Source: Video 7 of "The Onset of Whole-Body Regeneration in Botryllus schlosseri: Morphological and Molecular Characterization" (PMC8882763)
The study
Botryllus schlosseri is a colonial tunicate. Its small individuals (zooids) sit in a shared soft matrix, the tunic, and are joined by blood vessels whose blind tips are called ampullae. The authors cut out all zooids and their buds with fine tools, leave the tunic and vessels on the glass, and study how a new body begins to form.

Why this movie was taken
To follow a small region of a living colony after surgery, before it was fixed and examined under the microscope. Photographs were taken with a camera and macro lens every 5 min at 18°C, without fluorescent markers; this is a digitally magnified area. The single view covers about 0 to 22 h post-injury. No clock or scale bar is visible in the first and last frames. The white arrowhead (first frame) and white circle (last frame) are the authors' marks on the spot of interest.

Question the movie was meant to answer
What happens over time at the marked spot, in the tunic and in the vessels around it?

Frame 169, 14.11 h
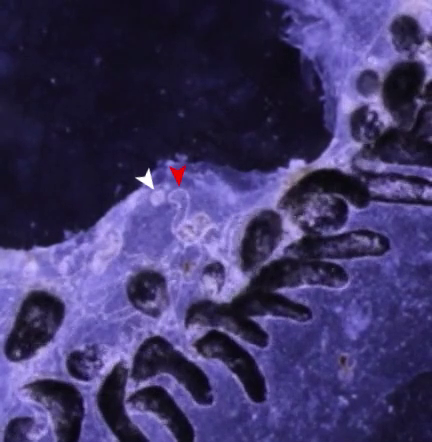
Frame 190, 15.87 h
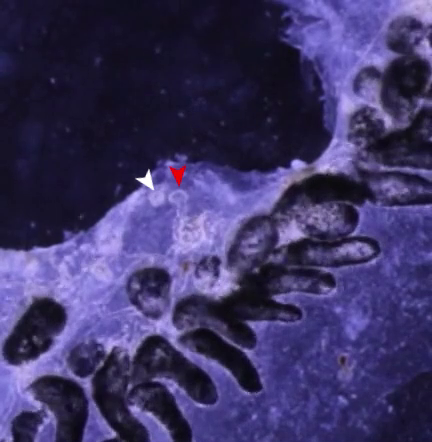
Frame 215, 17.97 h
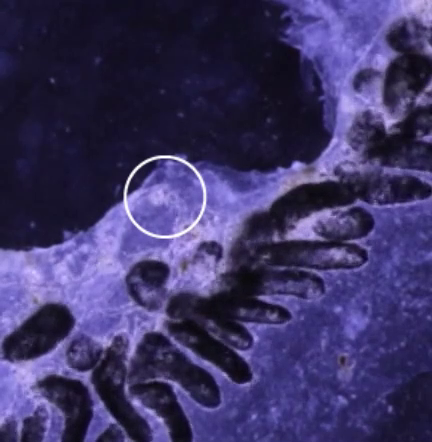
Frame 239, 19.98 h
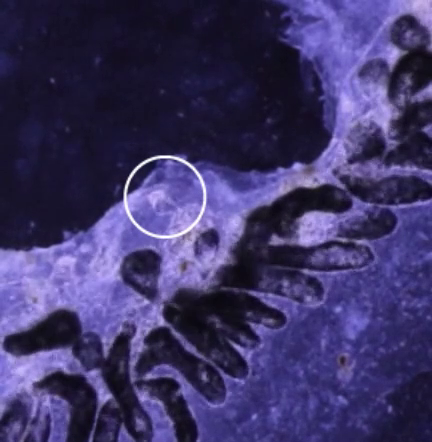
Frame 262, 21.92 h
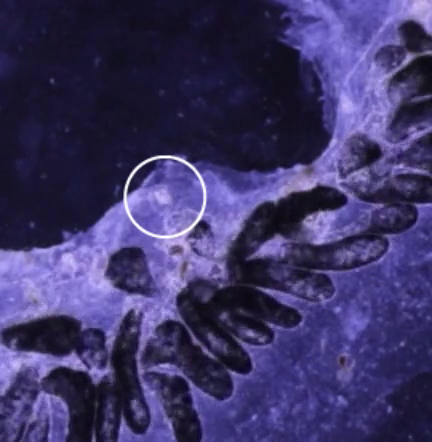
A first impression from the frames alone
Ampullae reverse from retreat to extension one after another, beginning at the ends of the row. Seen: tips at the ends of the row turn outward by about 14 to 16 h, while tips in the middle keep retreating until about 17 to 20 h. By 21.9 h most advance. Known: vessels of this species are reported to regress and re-extend over about 24 h after zooid removal (PMC8675491). The staggered local order is not explained by that. Inference: a purely global signal or a single pressure rise should turn all tips at about the same time, so local refilling, local tissue tension or neighbour-to-neighbour spread may set the timing.

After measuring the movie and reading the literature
Ampullae turn outward unevenly, not ends-first
After all bodies were cut out of a Botryllus colony, four of nine followed blind vessel tips clearly switched from retreat to outward growth within 22 h and the rest stalled, kept retreating or never retreated, with no ends-to-middle order.

The main test goes against the finding: the two outermost ampullae that could be followed are still retreating at 22 h, so the switch from retreat to extension does not begin at the ends of the row. The visible ends are also only the edge of a crop; full-colony tracking could not be done from this movie.

After all zooids are removed from a Botryllus colony, its blind vessel ends (ampullae) pull back and later push out. Over an almost still tunic (fixed edge at most 0.2 px, speck 2-3 px), I followed nine of them. Four of nine, T1-T4, clearly reverse, at 18.4, 18.8, 19.6 and 18.1 h, and regain 10-17 px. Two stall, T5 at 20.6 h or later and T6 at 14.1 h. Two still retreat. One, T0, moves outward throughout the tracked window and so has no reversal. Turning the measuring axis by 25 degrees leaves T1-T4 reversing, but T6 can lose its reversal altogether. The early 'ends' of the original claim are thus T0, which did not reverse, and T6, which may be mostly a sideways swing.

Within T0-T6 alone the order leans towards ends-first (rho -0.62, p=0.07); with all nine it does not (rho 0.25, p=0.76), and neighbours are no more alike than chance. The ranges of T1-T4 overlap, so their own order is not resolved.

Movie S6 is also uneven: three of five tracked tips reverse at 13.6-14.6 h, one is flat and one retreats to the end. In S9, neither tracked tip shows a believable reversal by 22 h. S8 and S2 could not be used, and no uninjured control was opened.

The cause is untested. Four tips in S7 pause together near 10-11.5 h, and two in S9 are flat at about 8-12.5 h, but none of five in S6 pauses then. That leaves room for a shared cue with local delays, and the first reader's case against a global signal does not hold. Refilling, tension and neighbour spread cannot be separated, as flow and force are not seen.

The nearest paper, PMC8675491, already describes global regression and re-extension in about 24 h after this surgery. The source paper uses this movie for tissue fusion and mentions vascular remodeling; its supplements that I opened show no tip timing. What is left is a small quantitative detail: how unevenly individual ampullae turn, in two movies.

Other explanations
1) Ends-to-centre or neighbour spread: about 5%. For: rho -0.62 (p=0.07) within T0-T6. Against: R and T8 unturned at 22 h, T0 has no reversal, T6 depends on axis, T5 is late, no neighbour similarity, not in S6. 
2) One shared cue with different local delays (overlaps with the best explanation): about 50%. For: T1-T4 turn at 18.1-19.6 h; T1, T3, T4 and T5 pause near 10-11.5 h; two of two S9 tips have a flat stretch at about 8-12.5 h (read from the tracks). Against: S6 does not pause then (0 of 5 tips); 5 of 9 S7 tips do not reverse clearly. S7 and S9 may be one session. 
3) Local refilling or branch connections: about 25%. For: pale lumens and a thin neck behind T0. Flow is not seen. 
4) Rotation or crowding: about 15% as the main cause; likely for T6 and part of T0. Against: T1-T4 pass the axis test. 
5) Drift, focus or splice: below 2%.

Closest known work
Nearest: PMC8675491 (opened by keyword): B. schlosseri vessels undergo 'a characteristic global regression, followed by vessel re-extension toward the colony periphery', about 24 h, consistent among genotypes. Same: species, surgery, retreat then return. What is left as new: per-ampulla turning times in two movies, with 4 of 9 and 3 of 5 tips reversed by 22 h. This fits 'about 24 h' and does not contradict it. PMC9720745 (opened by keyword): ampullae pulse synchronously across the colony at about 0.01 Hz, a different time scale. PMC4173039 (opened by keyword): vessel regrowth after vessel ablation; no retreat order in the passages read. A search for the ECM-regression paper did not find it.

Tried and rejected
Drift and speck correction as cause. Choice of axis: leaves T1-T4, removes T6. Ends-first and neighbour tests. S6 order: rho 0.0, p=0.51, six tips, including P6 placed by eye as unturned because it was lost and never tracked. S9: tracked Q1 turns at 21.3 h with +12.8 px, but this comes from a jump in the last frames (scatter 1.6 px) and is not counted; Q3 retreats to 22 h; a planned third tip was dropped for unreliable positions. One S9 landmark registration failed in two samples (14 px), the other was steady within 0.2 px. Shared 10-11.5 h pause as a general event: absent in S6.

